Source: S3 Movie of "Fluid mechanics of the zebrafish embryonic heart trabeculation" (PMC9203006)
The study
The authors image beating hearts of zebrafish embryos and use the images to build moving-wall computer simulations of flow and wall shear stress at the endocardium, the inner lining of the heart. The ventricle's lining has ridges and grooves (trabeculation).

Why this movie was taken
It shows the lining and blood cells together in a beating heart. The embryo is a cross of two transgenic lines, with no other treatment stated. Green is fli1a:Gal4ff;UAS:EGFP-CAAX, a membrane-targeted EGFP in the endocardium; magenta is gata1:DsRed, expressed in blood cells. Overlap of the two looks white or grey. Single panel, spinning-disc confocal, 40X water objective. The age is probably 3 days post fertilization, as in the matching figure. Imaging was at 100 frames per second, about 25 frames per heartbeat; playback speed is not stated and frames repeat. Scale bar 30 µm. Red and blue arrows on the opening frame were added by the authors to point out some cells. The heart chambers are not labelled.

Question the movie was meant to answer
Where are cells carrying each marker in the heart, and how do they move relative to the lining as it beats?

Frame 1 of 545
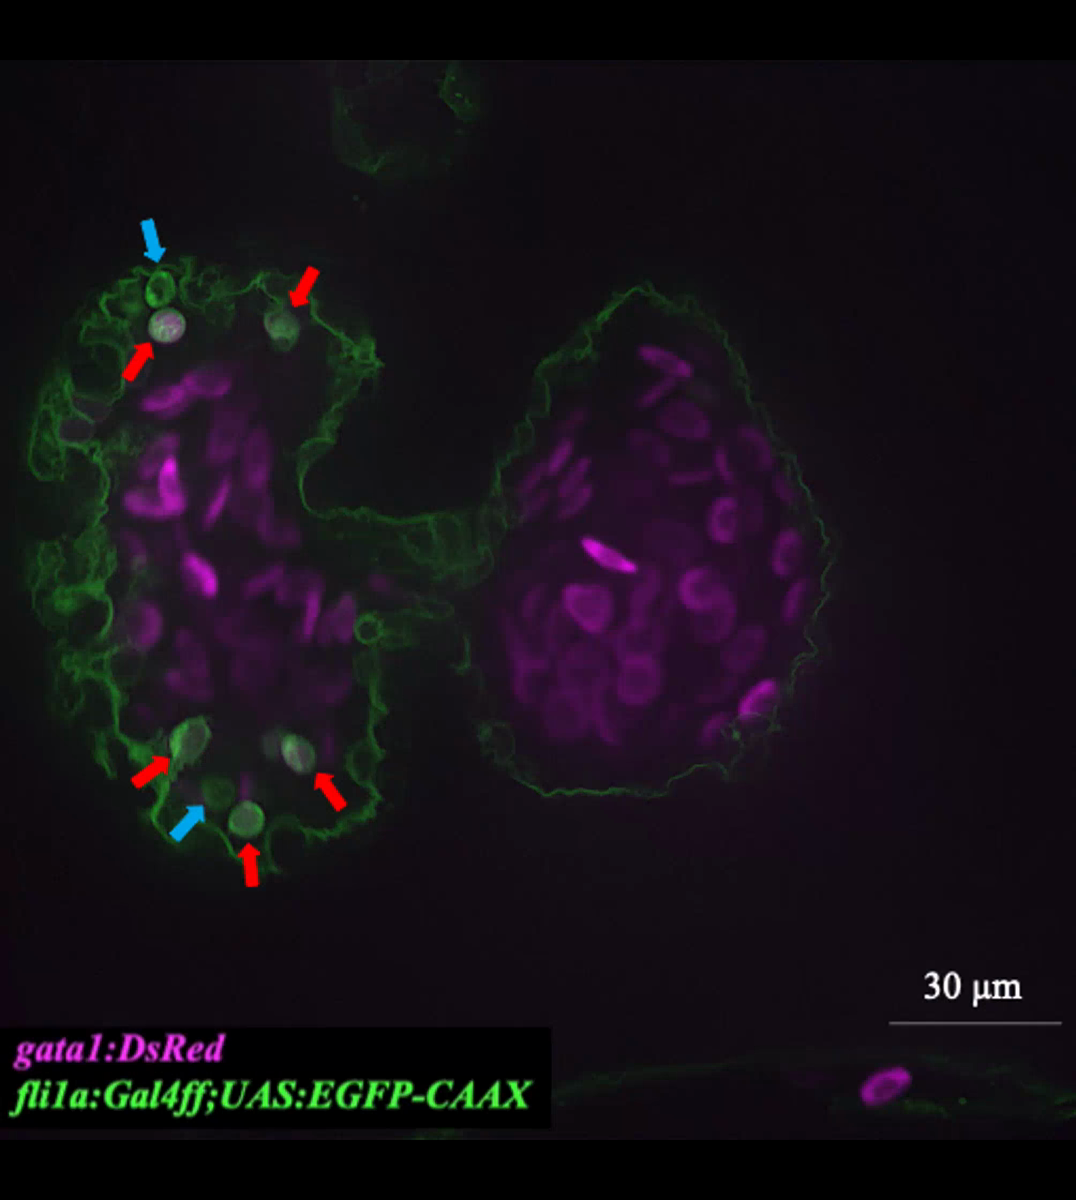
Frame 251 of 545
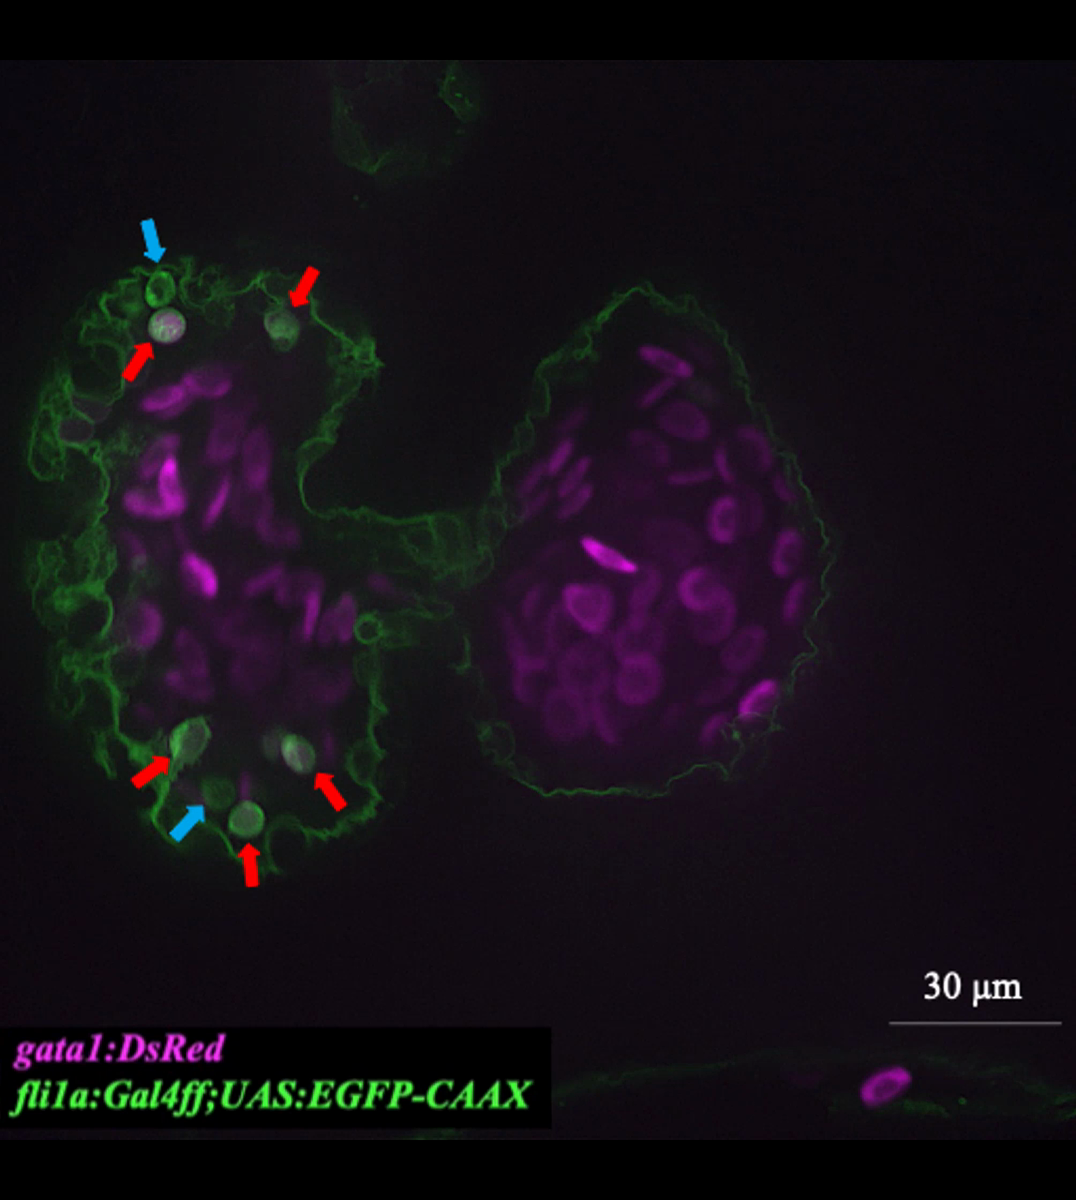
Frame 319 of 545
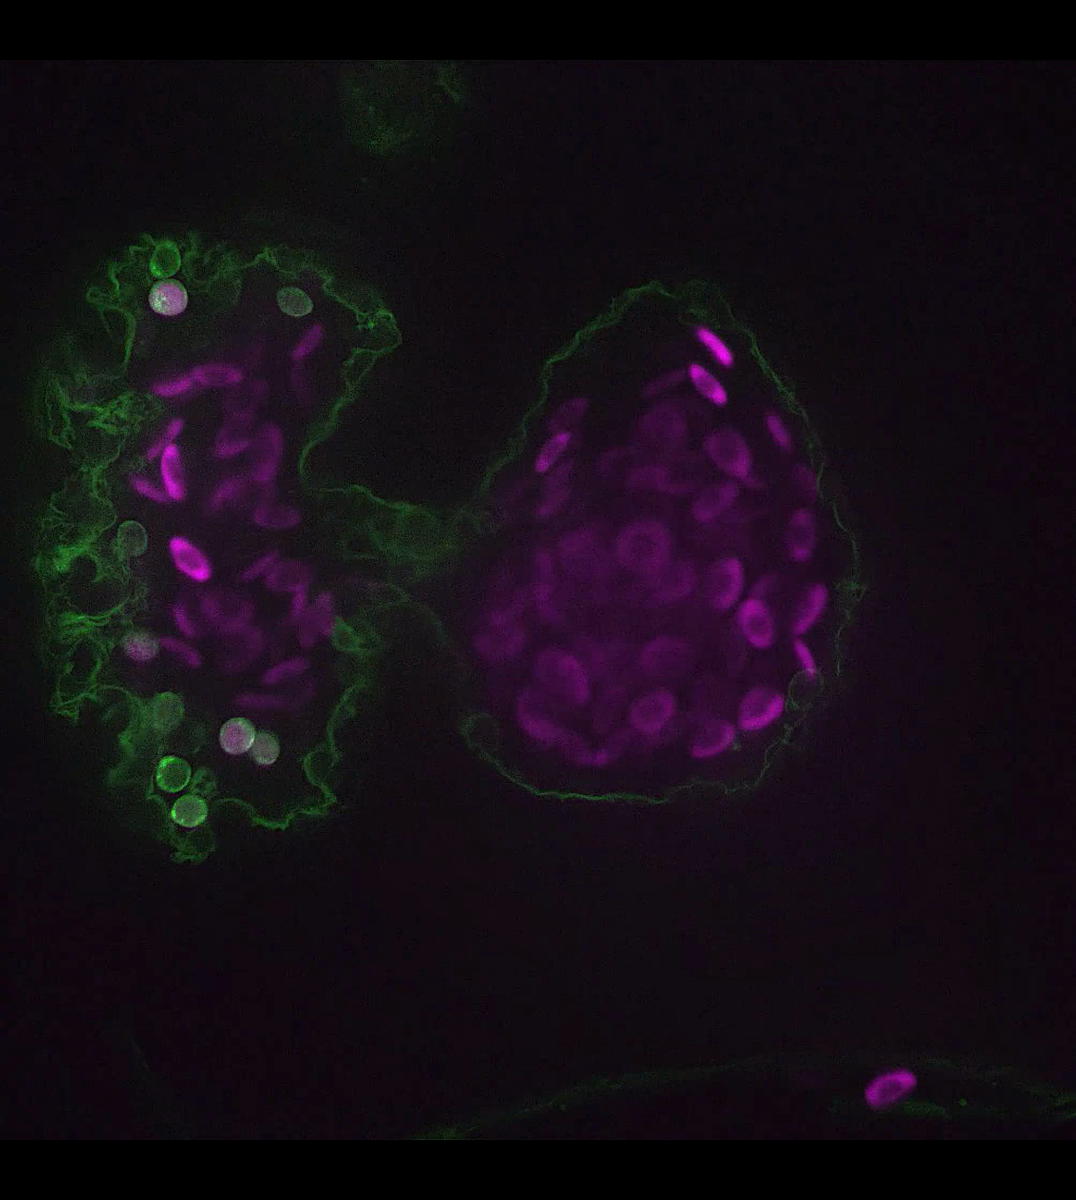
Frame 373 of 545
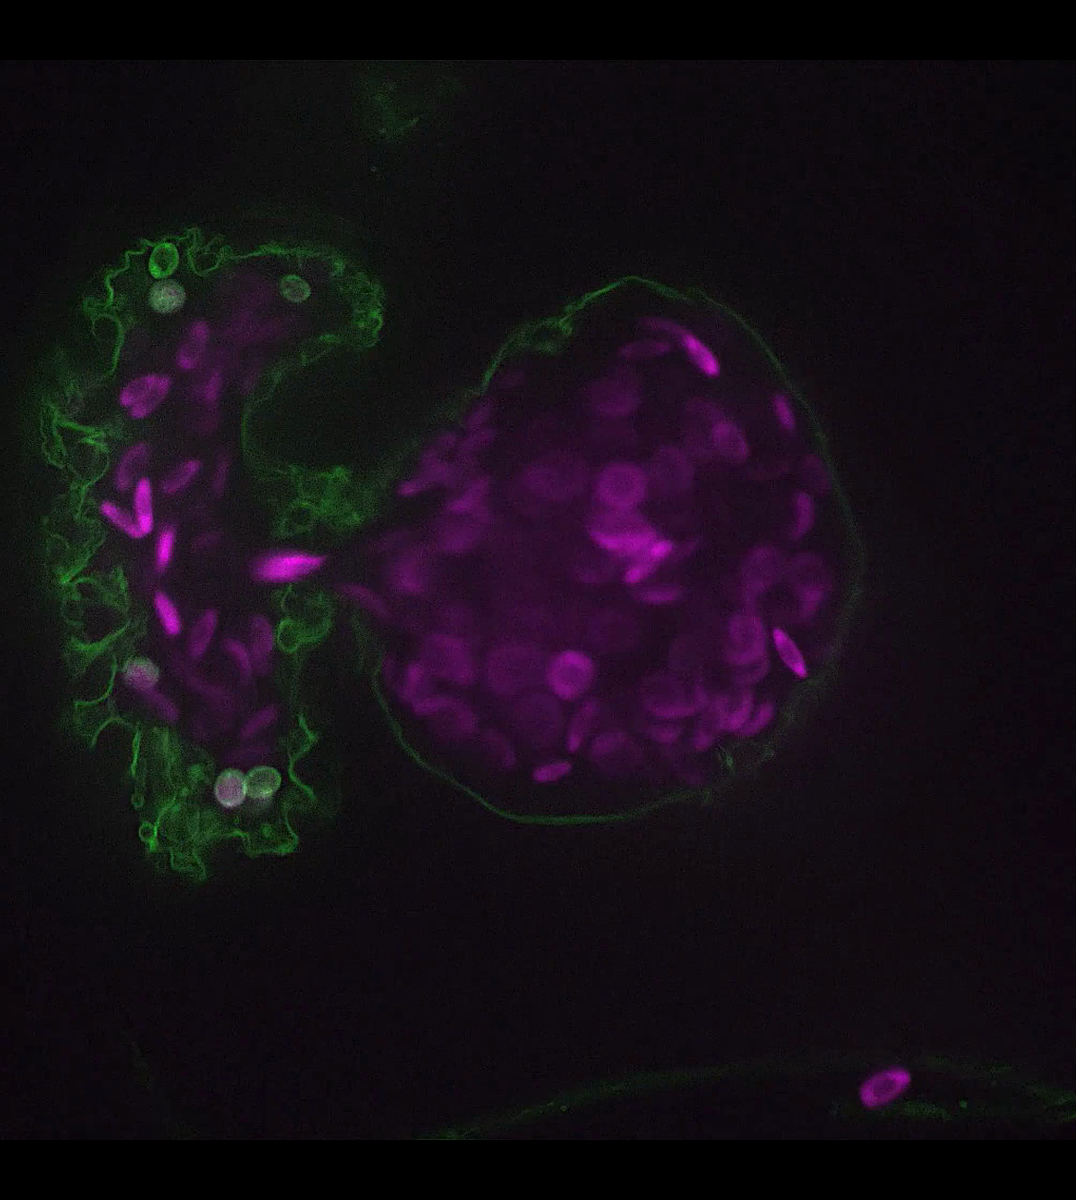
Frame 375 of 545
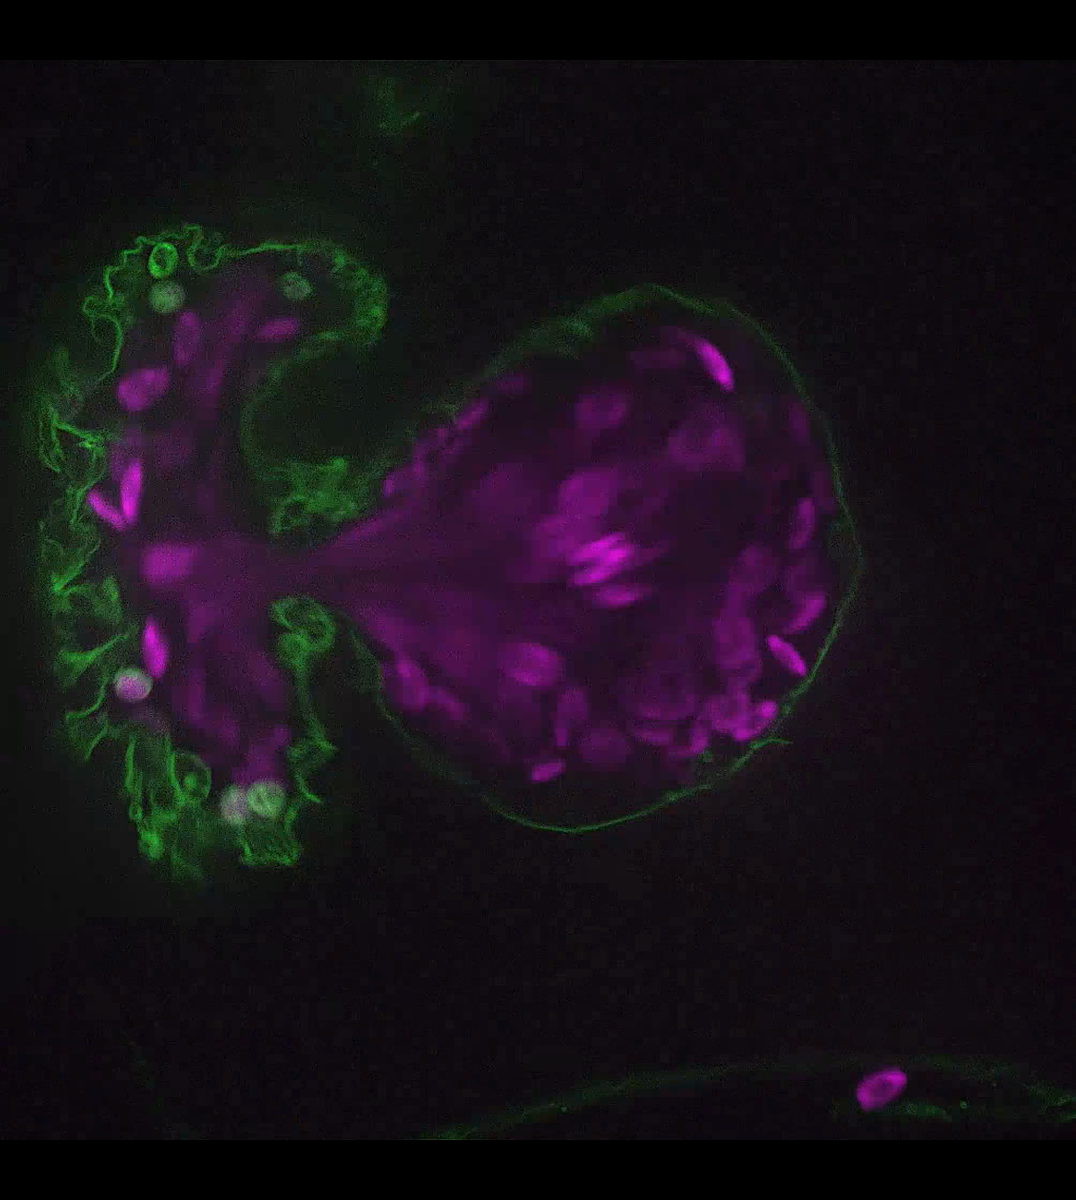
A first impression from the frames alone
Rounded EGFP-positive cells, many also gata1:DsRed-positive, keep their places on the ventricular lining over a full beat while erythrocytes are exchanged. Seen: at matching phases one beat apart (1 vs 487; about 347 vs 545), the upper trio and the lower cells return to within about 1-2 µm of their places, while the free DsRed cells around them are differently arranged. At 477-498 erythrocytes have left the lumen beside the lower end wall but the rounded cells remain. Established: blood progenitors attached to the endocardium, many gata1:DsRed-positive, are reported in other zebrafish hearts (PMC11366026). Inference: these are the same kind of cell, held by adhesion or lodging. In a study of wall shear they would also be living objects on the wall that a smooth-walled flow model may leave out.

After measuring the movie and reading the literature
Round blood-like cells stay on the heart lining
In one beating zebrafish embryo heart, eight of eight tracked round cells in the ventricle returned to within about 2.3 µm of the same place one heartbeat later while free red cells were reshuffled, which the movie's authors had already reported, interpreted and simulated.

The ventricle of this embryonic heart holds two kinds of cell. Flattened, DsRed-bright, EGFP-dark erythrocytes fill the lumen. Rounder cells with green membranes and varying red sit among the folds of the lining. The first reader said the round cells keep their places over a beat while erythrocytes change. For the cells tested that is right, in one heart, one plane and one beat.

The first 280 frames are one still image, followed by about 33 distinct images. Matching the lining puts equal phases 24 images apart. I tracked eight hand-chosen round cells at six such pairs. All 48 matches fall within 2.3 µm, the upper three cells within 0.9 µm; the lining itself is offset by about 0.55 µm at 347/545. Under one strict limit 38 of 48 cell matches pass and 1 of 61 red-only matches passes. The pairs share one beat and are not independent.

Some results cut the other way. The lower double-positive pair fails the limit in most pairs and shifts 1-2 µm relative to its neighbours, so it may wobble. One red-only object passed, and a red object beyond the inlet fold, left out of my first list, also recurs. One bright erythrocyte stays near the wall for much of a beat, though it was absent a beat earlier. The pair 1 vs 487 was not the best match; 493 is closer.

What holds the cells is untested. One beat excludes simple passage with the blood but not gentle lodging. Adhesion is likely from other hearts: PMC11366026, opened, describes rounded haematopoietic cells, many gata1:DsRed-positive, stably attached to the endocardium at about this age, fewer without Itga4 or Vcam1b and persisting without trabeculae. These two markers do not establish progenitor identity or origin.

None of this is new. The source paper says the cells move with the wall, are not washed away and return "with high precision" after a cycle. It infers attachment, concedes lubrication and proposes haematopoietic identity. Fig 5 shows this image with the same arrows and plots wall shear with and without the cells; Fig 1 shows them segmented. The supplement describes them as moving bodies in the simulations, so the suggestion that a flow model leaves them out fails for the grooves.

One loose end is weak: a red, green-poor object at a groove mouth looks alike in two of six matched pairs and differs in four. The finding is real, ordinary and already reported.

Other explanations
(1) Mechanical lodging or lubrication without adhesion, about 15%. FOR: gaps to the wall, the lower pair's 1-2 µm shift, only one beat; the authors concede it remains possible. AGAINST: 48 of 48 matches return within less than a cell diameter, and in PMC11366026 attachment persists without trabeculae and falls without Itga4/Vcam1b.
(2) Endocardial folds or bulging endocardial cells cut across, about 5%, mainly for EGFP-only rings. FOR: wall connections were visible for some cells. AGAINST: spherical DsRed-containing cells clear of the wall.
(3) Splice or gated loop, under 2%. AGAINST: DsRed-only objects do not recur at matched phase (1 of 61).
(4) Bleed-through making false double positives, about 5% for the bright ones. AGAINST: erythrocytes are DsRed-bright and green-dark; neighbouring green cells differ in red (22 vs 80 grey levels). Weak red in green-rich cells is not excluded.
(5) Dorsal aorta versus endocardial origin: undecidable here; both contribute in PMC11366026. Rivals overlap and need not sum to 100%.

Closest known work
PMC9203006 (source, opened): same cells, movie, and claim of precise return and attachment, plus shear simulations. Left over here: only the tracked displacements and the erythrocyte comparison, which are confirmation and not a new finding.
PMC11366026 (opened at passages): beating-heart imaging at 100 fps, rounded cells, many gata1:DsRed+, stably attached, mainly on the ventricular outer curvature, dependent on Itga4/Vcam1b and at least partly independent of trabeculation and shear. Differs in cd41, Runx1 and kdrl reporters, lineage tracing and many hearts.
PMC11667111 and PMC12014711 (search results only, not opened): reviews of endocardial haematopoiesis.

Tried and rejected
(a) Loop or splice: rejected, red patterns differ at matched green phase. (b) Green round cell in the atrium (about 389-476) as a further held cell: never recurs at a matched phase, unclassed. (c) Bright DsRed cell at the lower-left wall, 399-502, as a long-staying erythrocyte: absent one beat earlier and drifts along the wall; it does show that an erythrocyte can stay near the wall for much of a beat. (d) DsRed-only groove-mouth object: inconclusive, 2 of 6 pairs alike. (e) The red object at (443,676) that recurs at 347/545 was not identified; it lies beyond the inlet fold, outside the ventricular lumen.

